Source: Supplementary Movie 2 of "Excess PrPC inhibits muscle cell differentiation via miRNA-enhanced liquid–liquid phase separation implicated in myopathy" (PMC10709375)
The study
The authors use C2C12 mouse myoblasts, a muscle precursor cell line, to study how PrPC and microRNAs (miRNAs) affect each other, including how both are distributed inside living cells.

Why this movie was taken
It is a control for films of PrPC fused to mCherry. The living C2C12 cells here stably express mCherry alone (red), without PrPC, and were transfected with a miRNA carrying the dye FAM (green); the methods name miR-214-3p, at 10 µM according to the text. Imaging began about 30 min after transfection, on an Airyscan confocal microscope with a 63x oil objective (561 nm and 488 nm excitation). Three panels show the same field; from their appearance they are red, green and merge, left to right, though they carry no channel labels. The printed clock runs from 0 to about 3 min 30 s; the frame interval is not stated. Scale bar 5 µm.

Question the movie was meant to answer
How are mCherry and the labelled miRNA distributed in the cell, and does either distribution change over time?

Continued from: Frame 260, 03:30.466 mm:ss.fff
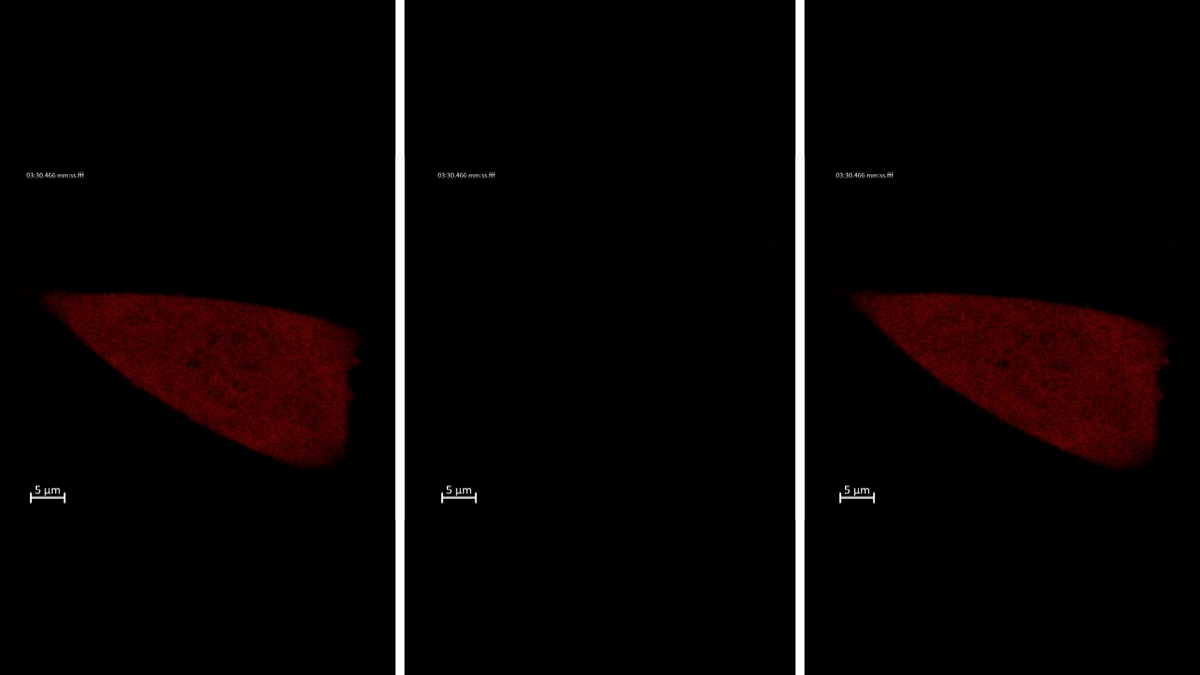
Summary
Free mCherry has no known targeting signal, so it should diffuse through whatever space is open to it in the myoblast. From 0 to 03:30 it stays dispersed through the cell body, dims by about 15%, probably by bleaching, and does not condense. The only local excess is a weak spot behind the broad end, about 1.35 times its surroundings, that blurs into a slightly brighter zone after about 40 seconds. Mid-cell dim patches stay fixed within a fraction of a micrometre while their contrast varies; they are probably anchored organelles or nucleoli that exclude mCherry.

The margin is more active. A bump on the lower long edge is present from about 01:25 to 02:05, and another rises at the same spot from about 02:54 and is only fading at 03:30. A low bump on the upper edge grows from about 01:25, peaks near 02:00 and is nearly gone by 02:29. A finger of just over 1 µm appears at the broad end by 03:14. Meanwhile both ends draw in by 1–2 µm while the long edges hold. Local actin turnover and weak contraction could drive these changes, but neither is labelled.

Transfected miRNA would need to cross the membrane, usually by endocytosis, and escape endosomes to reach the cytosol. Here FAM signal is limited to faint, stationary edge specks and passing particles outside, several of which also give mCherry-channel signal; no uptake is visible.

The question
The movie answers it partly. For mCherry in this cell the answer is fairly clear: it is diffuse from 00:00 to 03:30, and its distribution does not change apart from dimming, the weak spot blurring and small edge movements. That matches the study's description of this control, in which miRNA did not induce phase separation of mCherry.

For miRNA the answer is weak. FAM specks lie just outside the long edges from the start, fade to less than half and do not move inward, and no signal builds up inside. Low uptake, quenching in acidic endosomes or the display settings could hide internal miRNA. With one cell, one optical section and so little miRNA, the film gives no sign that mCherry recruits miRNA, but tests this poorly. The study's other mCherry control (Supplementary Movie 3) is stronger: a bright FAM punctum sits at or within the cell's edge throughout, and mCherry does not visibly gather around it.

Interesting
1. The lower edge forms a bump twice at the same spot, to within about 0.3 µm. This could mark a site of repeated actin assembly. I am confident of the bumps and the shared site, but not of the cause; a shifting fold is possible. Imaging LifeAct in fast z-stacks, with and without an Arp2/3 inhibitor, would test it.

2. Both ends draw in. The thick part of the tapered process shortens by about 2 µm, mostly in the first 85 seconds, and leaves a thin thread like a retraction fibre; the broad end retreats by 1–1.7 µm, mostly before 02:30, and its lower corner by about 1 µm, mostly later. I am fairly confident of this, because the long edges and interior patches stay fixed and bleaching was allowed for. The cell could be contracting or responding to light; lifting of thin edges out of the optical section is still possible. A membrane dye, z-stacks and lower light dose would help.

3. FAM specks stay along the long edges without entering. They could be complexes held on the membrane or the nearby substrate. I am confident they are stationary, but unsure what they are; similar edge specks appear in the other mCherry control. Untransfected cells would reveal autofluorescence; a membrane marker, trypan blue quenching of external FAM, and hours of imaging with an endosome marker would test attachment and later uptake.

